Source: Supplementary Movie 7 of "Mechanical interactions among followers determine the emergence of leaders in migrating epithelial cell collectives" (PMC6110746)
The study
The authors grow confluent epithelial monolayers inside a confined area, lift off the confinement so that the sheet can move into free space, and ask how leader cells arise at the margin. They measure cell motion, traction on the substrate and stress within the sheet.

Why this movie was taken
It gives the velocity profile over time of the migrating monolayer, to set beside the force measurements. The cells are most likely untreated MDCK II (dog kidney) cells on a soft polyacrylamide gel; the movie's own caption does not say. It is a computed map, not a direct image of cells. Colour gives speed, on a bar from 0 (dark blue) through 30 (green) to 60 µm/h (orange-red); white arrows presumably give local direction and size of velocity. Single panel; the sheet appears to be on the right and the free space on the left. A clock starts at 00:00, probably hours:minutes. The frame interval is not stated, there is no labelled length scale, and the movie ends by fading to black.

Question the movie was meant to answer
How fast, in which direction and where in the monolayer do cells move over time?

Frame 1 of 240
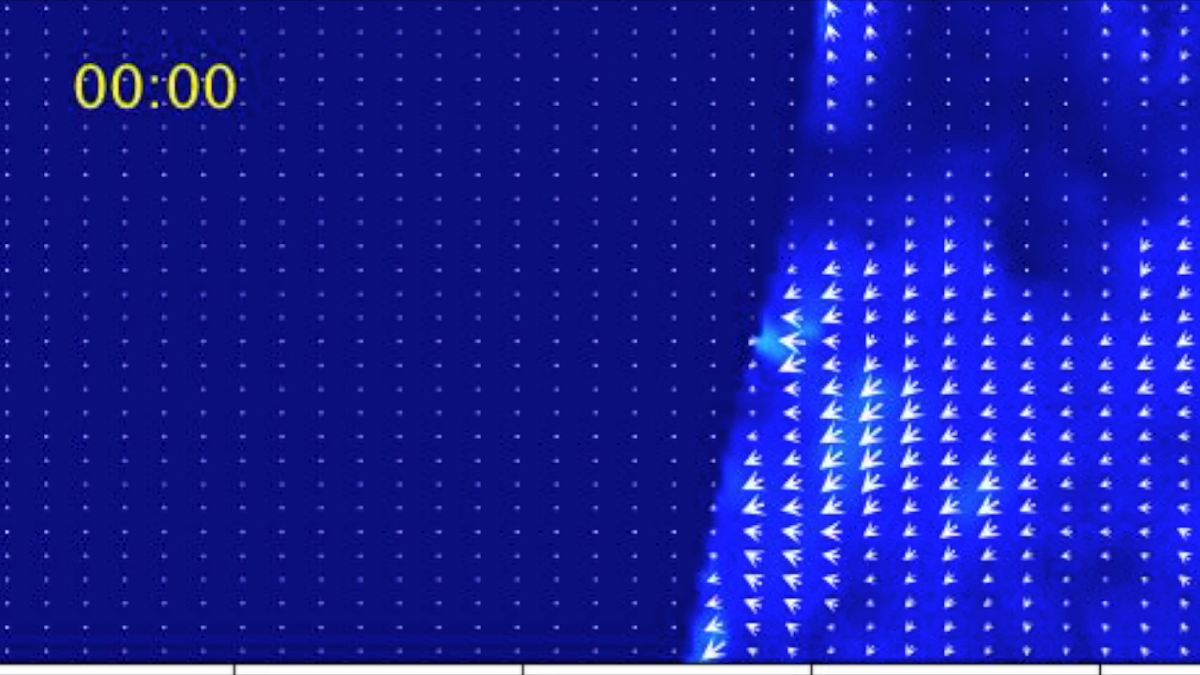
The system is an epithelial sheet, probably MDCK II cells on a soft gel, that has lost its confinement along one margin. Cells in such a sheet are coupled through E-cadherin junctions linked to actomyosin and grip the substrate through integrin adhesions, so each cell's movement depends on its own traction and on the pull and push of its neighbours. In other epithelial monolayers, free space lets margin cells extend lamellipodia, and some become leaders at the tips of multicellular fingers. The experiment asks whether a leader arises by its own initiative or with mechanical help from the followers behind it; this map supplies the motion to set against traction and stress.

At time zero the margin is still nearly straight, with no finger, yet the sheet is already moving unevenly. Across much of it, cells many rows deep drift together toward the free space and obliquely along the margin, mostly at roughly 10 µm/h, with faster patches perhaps near 20 both at the edge and behind it. A neighbouring region is almost still, and beyond it margin cells slide parallel to the edge. Coordinated groups therefore exist before any protrusion is visible, probably reflecting junctional coupling, though one velocity map cannot show who is pulling whom. The empty gel gives essentially zero velocity.

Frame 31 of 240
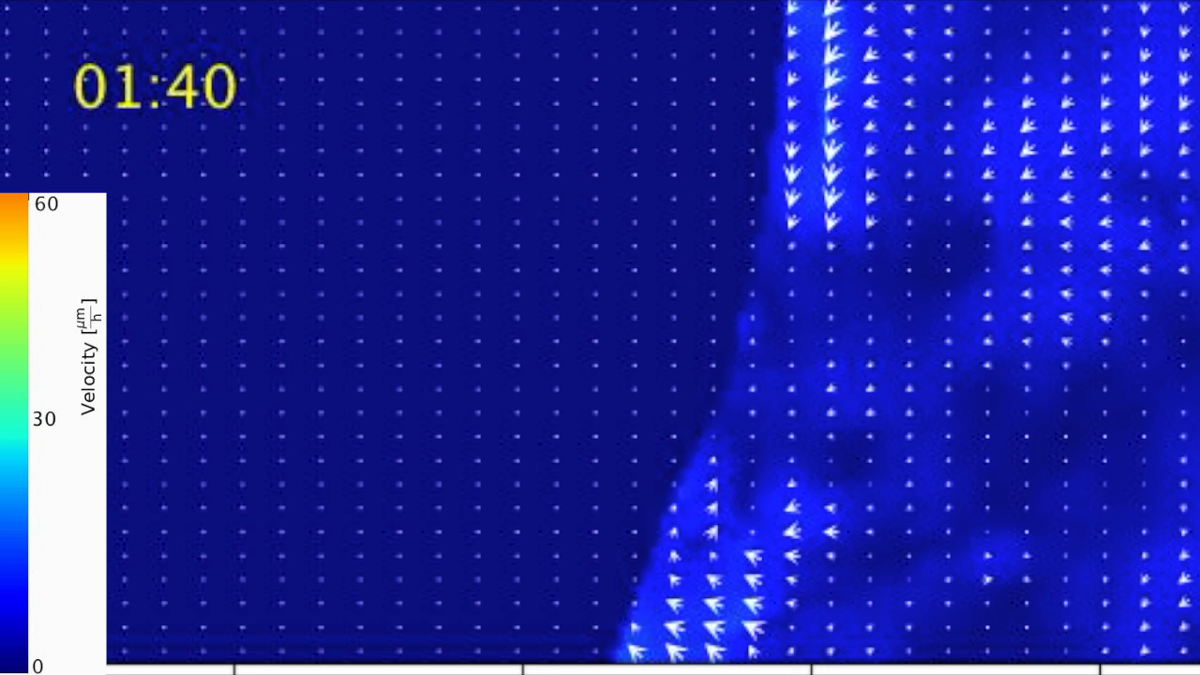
The sheet begins to advance unevenly, and its motion is intermittent. The oblique inner drift was already under way at time zero, but at 00:10 margin cells in its path first slid the other way along the edge, at about 15 µm/h. They then swung round into the line of the drift: around 00:30 a small group sped up to roughly 40 µm/h, mostly along the edge, by 00:50 a larger group moved outward at about 25–30, and by 01:20 the burst was over. Inner motion could have entrained the margin, but pushing is unlikely. In the study's stress map of the same field (Supplementary Movie 6), this strip and the rows behind it carry substantial stress, presumably tension, which drops from at least 30 Pa to about 22 at the margin as the burst ends. A lamellipodial surge that relaxes tension fits better, although edge speeds are less reliable because sheet and bare gel meet there.

By 01:40 much of the nearby interior is nearly still, while a deeper group still drifts marginward. The margin stretch beyond the burst has gained the most ground, and its cells still move outward. At the opposite end, margin cells have reversed their slide along the edge. Such reversals suggest no stable leader has yet been established.

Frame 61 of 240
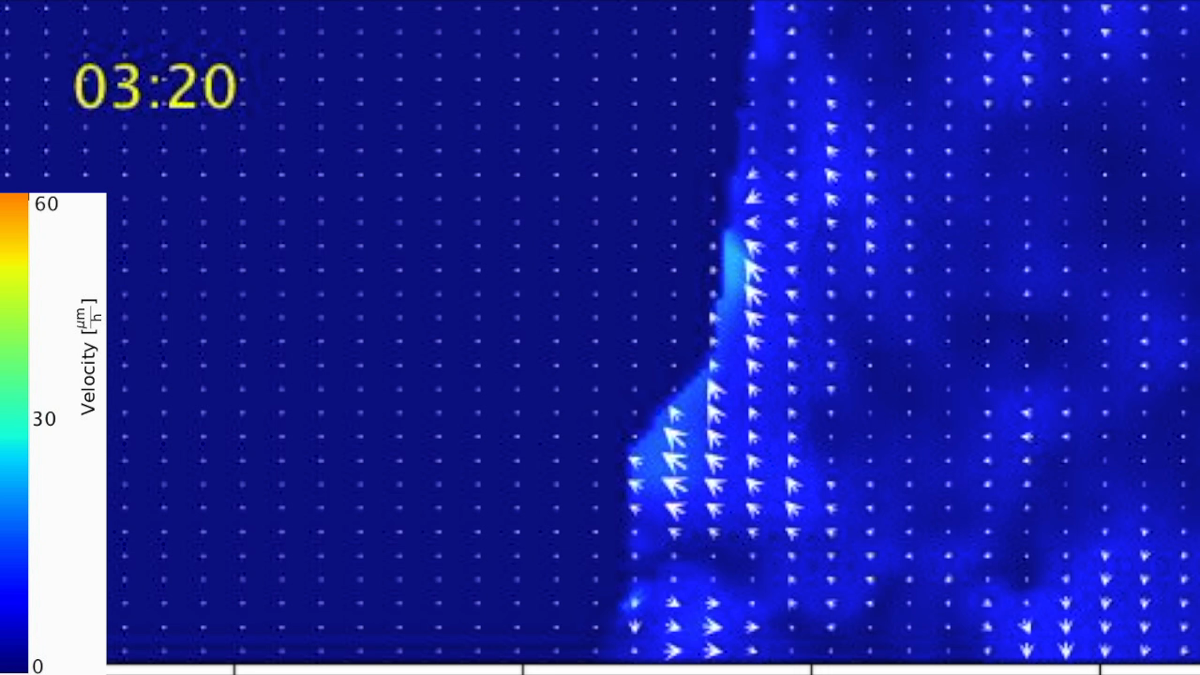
The margin cells now move as a coherent strip, and a broad shoulder is emerging on the sheet. The cells sliding along the far end of the margin peaked at about 20–25 µm/h near 01:50–02:00, but that stream had collapsed by 02:10. Mid-margin cells then began moving the opposite way. By 02:40 this motion joined a strip only a few arrow columns deep, and at 03:00 it surged locally to about 35 µm/h, mostly along the edge. By 03:20 it has slowed and turned more outward, carrying the shoulder into free space.

Such alignment probably reflects junctions, perhaps with a marginal actin cable, coupling neighbouring cells. The cells directly behind were nearly still, so this burst was not preceded by clear inner drift. They were not idle, however. In the stress map of the same field (Supplementary Movie 6), stress in the rows behind rises from about 10 Pa near 02:00 to over 20 by 03:00–03:20, and at the shoulder from about 15 to nearly 30. Followers that barely move can thus share rising tension with the margin, which argues against a push from behind.

Beside the shoulder, the formerly most advanced margin cells have stalled and now drift weakly into the sheet. The edge itself gives back very little, and a rounded body against it makes tracking there less certain.

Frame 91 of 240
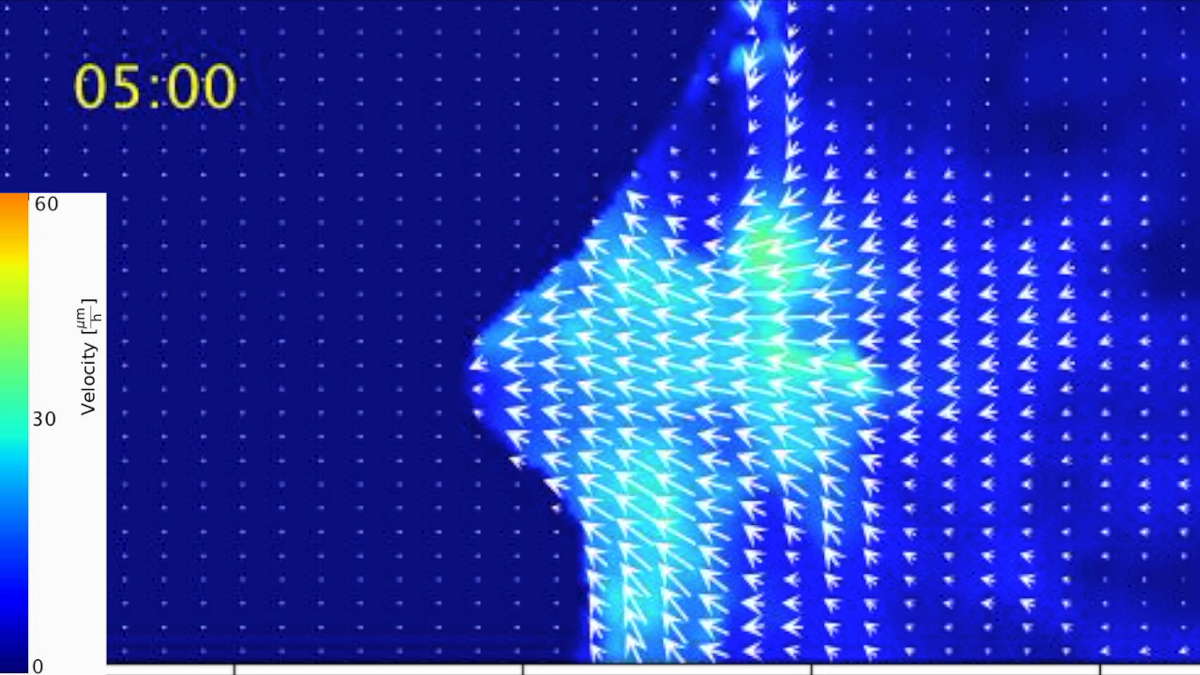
The shoulder has become a multicellular finger, and motion that began at the margin now involves many rows of followers. The tip cells surged first, at about 30–35 µm/h at 03:30 and locally over 40 at 03:40–03:50, while cells far behind moved slowly. By 04:10 cells along one flank and several rows back were heading outward at about 30, faster than the tip. The tip sped up again afterwards, and at 04:40 tip and followers moved together at roughly 30–35.

This order suggests a margin surge that mobilised followers, probably by stretching them through their junctions; in other MDCK sheets, stretch-activated ERK relays such recruitment rearward [PMC9573968]. When followers outran the tip at 04:10 they could have compressed it, but the stress map of the same field (Supplementary Movie 6) gives them about 20 Pa, presumably tension, so pushing is unlikely. That stress then falls to about 6 Pa by 04:50 as the finger's base flows outward, while the tip reaches at least 30: the load now sits at the front.

At 05:00 the tip has slowed to about 20 while cells at the finger's base remain near 30–35. Margin cells on both sides stream toward the finger, including those that were retreating, so it is drawing in its neighbours.

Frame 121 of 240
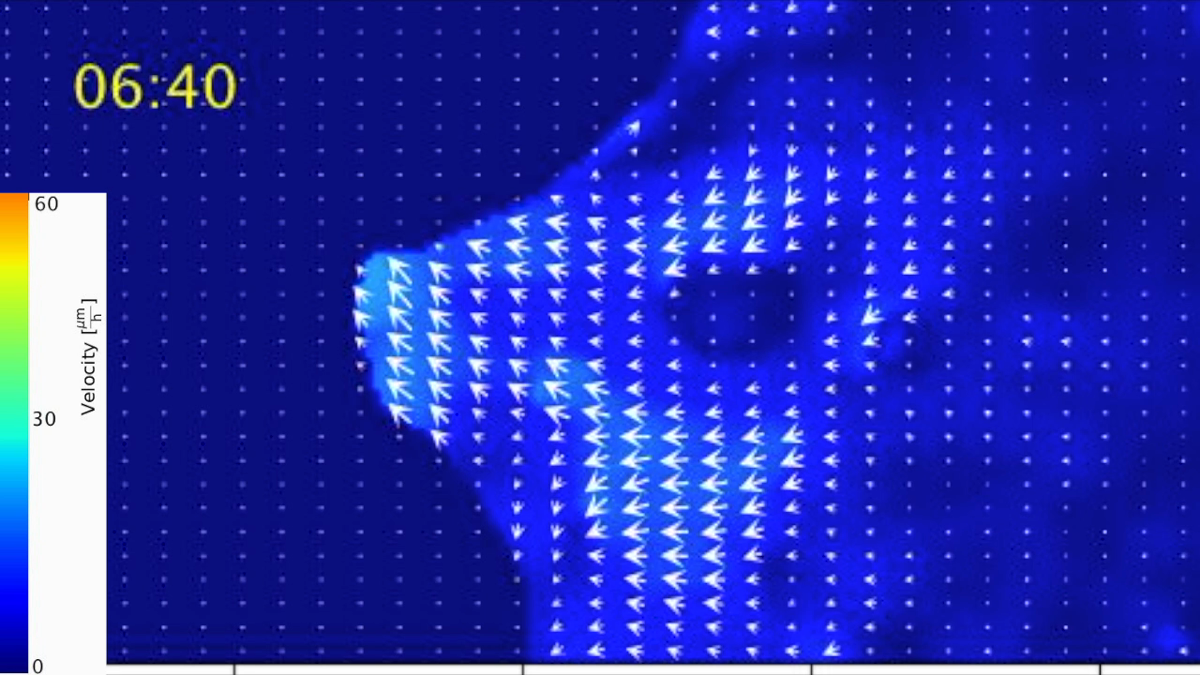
The finger keeps its lead, but the sheet no longer drives it as one coherent block. Neighbouring cells kept streaming in from both flanks, and at 05:30 the tip surged to about 30–35 µm/h, in line with the stream along one flank, while cells in the finger's core slowed. By 05:50 the tip had fallen to about 15 and part of the core was almost still. At 06:00 followers behind the other flank sped up to about 25 without an immediate tip response. Tip and followers therefore pulse out of step, perhaps because adhesions and junctions load and relax locally. In the stress map of the same field (Supplementary Movie 6) the tip carries at least 20–30 Pa through this period but the finger's base only about 1–4, so the still patches lie near slack tissue. They may be crowded where streams converge, though division or poor tracking could also explain them.

By 06:40 the blunter tip still advances obliquely at roughly 20, but a thin strip of margin cells on each flank now moves weakly away from it, while rows just behind one flank still stream in. Recruitment at the margin itself was therefore transient. Cells at one side of the base instead move straight outward, broadening the advance.

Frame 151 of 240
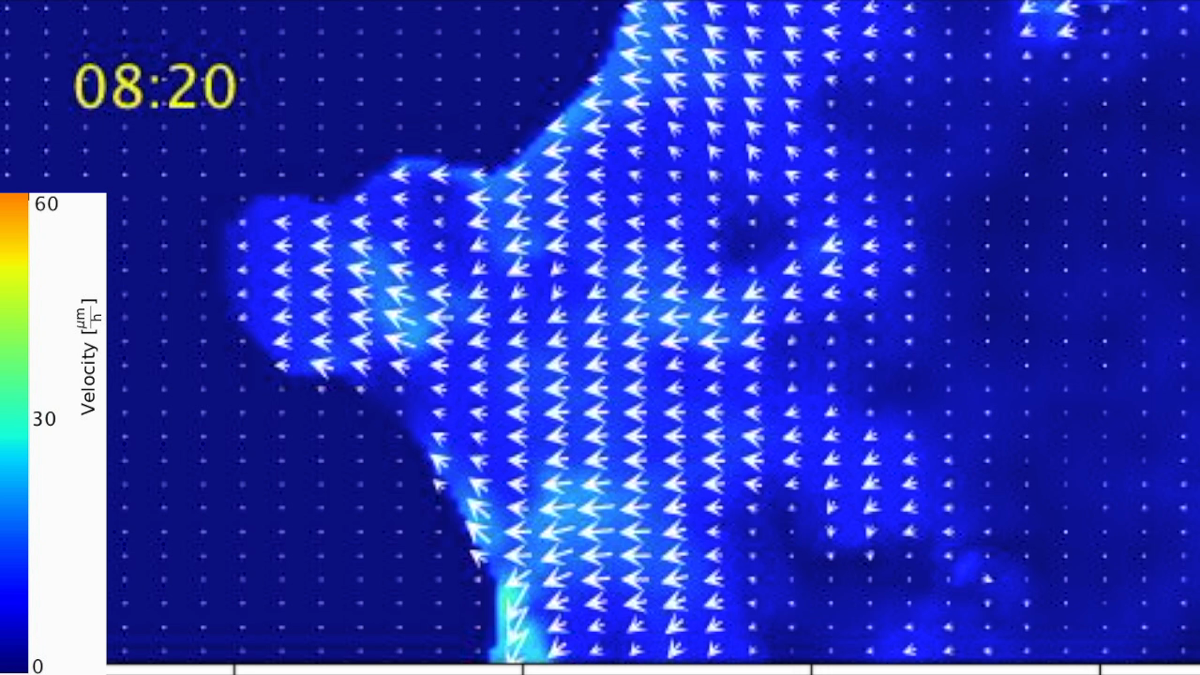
The finger first pulls ahead of its followers, then the sheet behind it is recruited again. From 06:50 to 07:40 the tip kept advancing at about 15–22 µm/h while outward flow at its base collapsed; at 07:10 some core cells even moved backward, and until 07:30 cells on one flank streamed away along the margin. Tissue between a moving tip and a stalled base should be stretched, and the stress map of the same field (Supplementary Movie 6) agrees: stress in the neck rises to about 24 Pa at 06:50–07:00, with the tip near 30, then halves by 07:20. That favours tip traction over pushing here and weakens my crowding explanation for the still core.

By 07:30 cells on the other flank were streaming to the tip again, so recruitment recurs, and at 07:50 a margin group farther along that flank moved outward at about 25–30. At 08:00–08:10 the finger surged to about 30–35, as many inner rows turned outward. By 08:20 the tip has slowed to about 10, but that inner flow holds at roughly 10–20. Stretch relayed through junctions could explain this delayed, longer-lasting response, though the flank stream may also have driven the surge. The finger is now longer, with a distinct neck, and the margin on both sides is moving too.

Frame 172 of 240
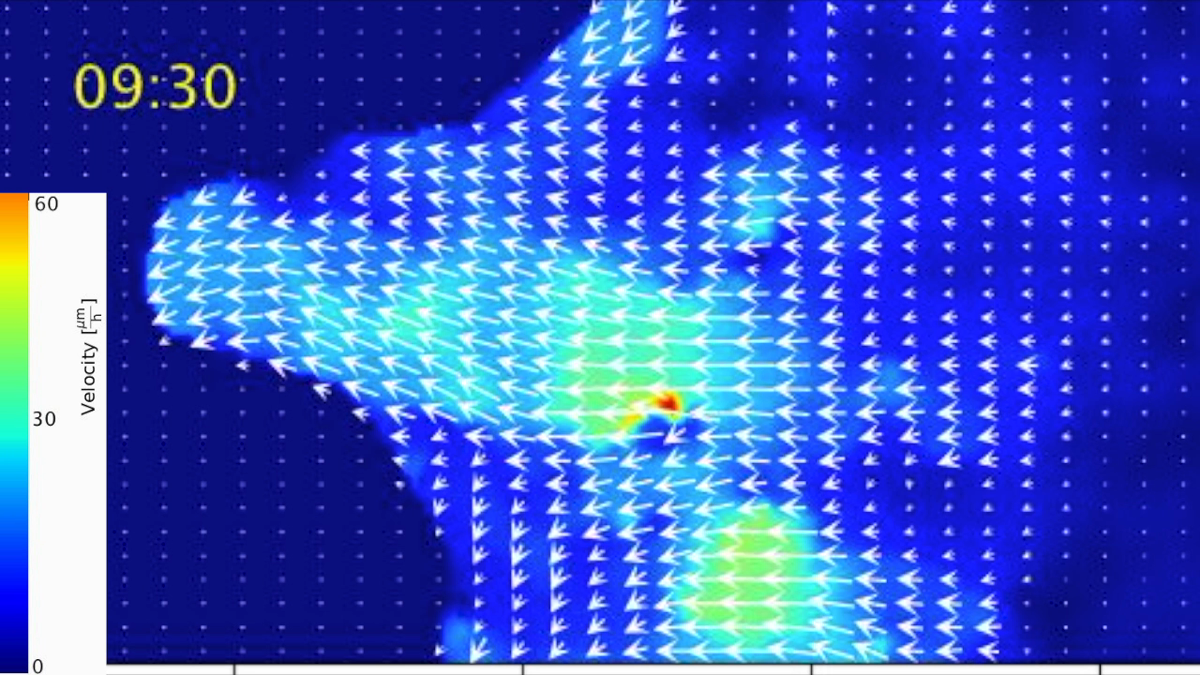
The sheet now mobilises in a wave that travels rearward, against the direction in which its cells move. Beside the finger, margin cells sped up first, to about 30–35 µm/h by 08:30. The fast zone then passed to cells behind them, and by 09:30 a deep group moves outward at about 40 while the margin there has slowed and slides away from the finger. Rows nearly still at 08:20 now drift outward too. Velocity waves that start at the front and run backward are known in other MDCK sheets [PMC5990758], where stretched followers can activate ERK, contract and stretch the next row [PMC9573968]. Here that relay is only a guess: the stress map shows almost no stress in this tissue, and the traction map shows the deep cells already gripping strongly at 08:30, about an hour before their speed peaks.

Within the finger, the followers took the lead this time. By 09:00 its neck flowed at about 25–30 behind a tip at 10–15, and only by 09:20 did the tip surge to 35–40. Followers closing on a slower tip should relieve its tension, and stress at the tip does fall, from about 21 Pa at 08:20 to 11 at 09:00, without any visible compression. At 09:30 the tip is back near 20, still slower than its followers. The tiny near-60 spot beside still cells is probably poor tracking.

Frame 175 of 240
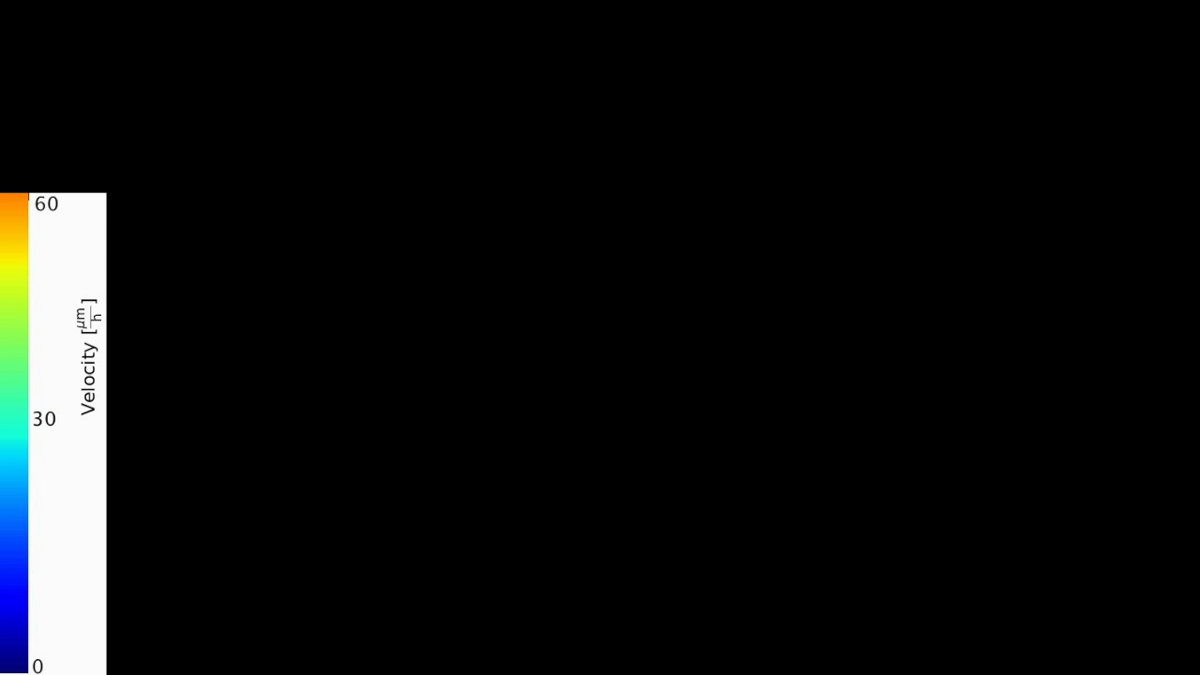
The sheet has no new recorded behaviour here: the velocity map holds at 09:30 and then goes black because the data end, so this is not cells stopping.

The record therefore stops with the system still in motion. At the last time point, the finger's tip advances at about 20 µm/h, its followers move faster behind it, and the deep group beside the finger flows outward at about 40. Whether those followers would have driven another tip surge, or the rearward wave would have gone deeper, is unknown. Across the movie, sometimes the tip and sometimes the followers sped up first, which suggests a two-way mechanical exchange, probably through junctions, rather than a leader simply towing passive cells. Velocity alone cannot separate pulling from pushing, but the stress map of the same field (Supplementary Movie 6) favours pulling: followers carried tension as the shoulder formed, and the tip carried most of it later. Its scale starts at zero, so compression would not be shown.

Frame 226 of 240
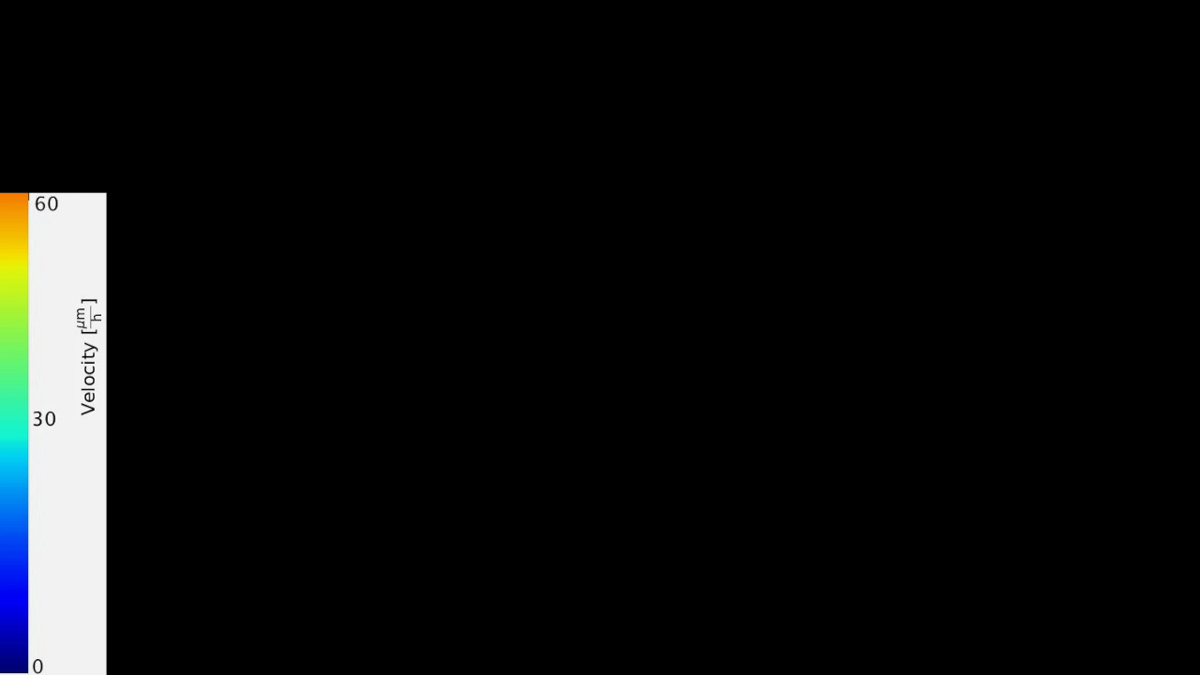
The sheet is no longer being recorded: no velocity data appear after 09:30, and only the speed scale remains as the movie fades out. This interval therefore says nothing about whether the finger kept advancing, stalled or drew in more followers, and the blank field must not be read as cells at rest.

What the system showed still ends at 09:30, with the finger's followers and the deep group beside it moving faster than the tip. My suggestion of a two-way exchange between margin and followers stands as an inference from the order of speed changes. The study's traction and stress maps of this same field (Supplementary Movies 4 and 6) favour tension rather than compression among followers before the shoulder grew out, but order and tension together still do not prove cause. That would need a perturbation, such as cutting behind the tip, and more margins, since this movie follows only one finger.

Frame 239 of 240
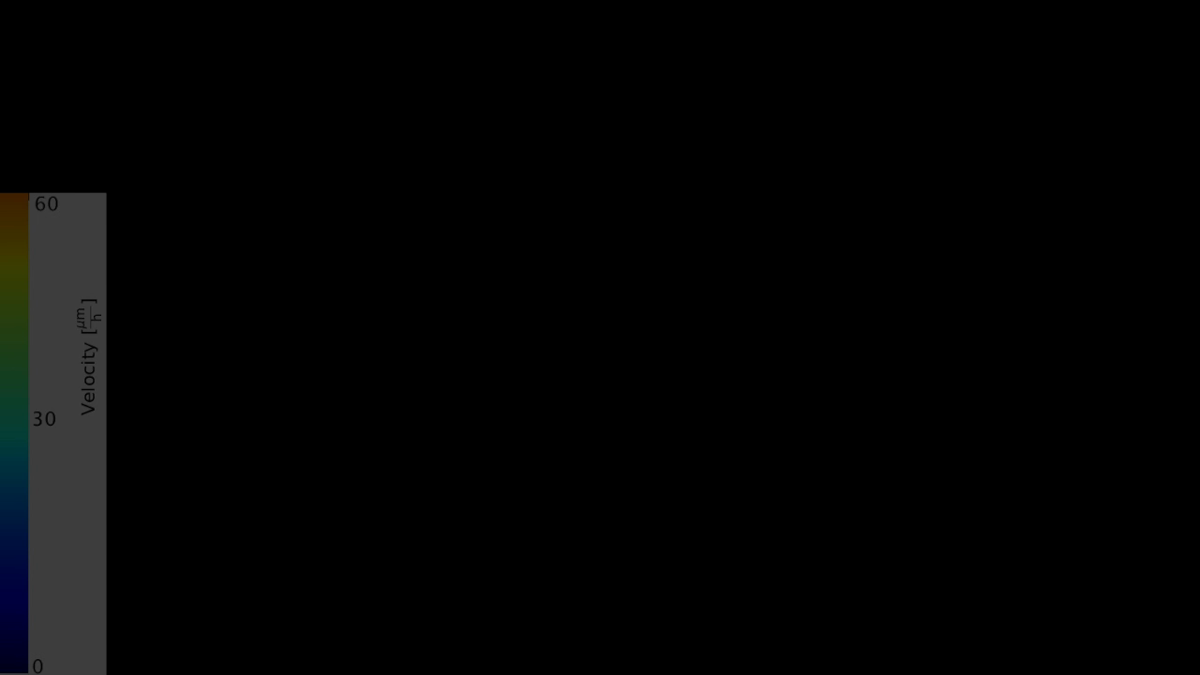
The sheet contributes no new data here: only the speed scale is left, dimming as the movie closes, so nothing about the cells after 09:30 can be read from it.

Taken as a whole, the recorded sheet answered where and how fast its cells move. An almost straight margin gave rise to one multicellular finger through bursts of about 20–40 µm/h, briefly nearer 50 at the tip, set against slower or nearly still neighbours. The first margin stretch to gain ground stalled, and the finger's recruitment of its flanks came and went, so leadership here looks like a state that the surrounding cells help to sustain or withdraw. Motion alone leaves open whether followers prepared the site: inner drift preceded the early burst, but not clearly the one that built the shoulder. The stress map of the same field shows tension building in those nearly still followers as the shoulder formed, which supports preparation by pulling, in line with the authors' caption that raised stress in followers leads to the leader.

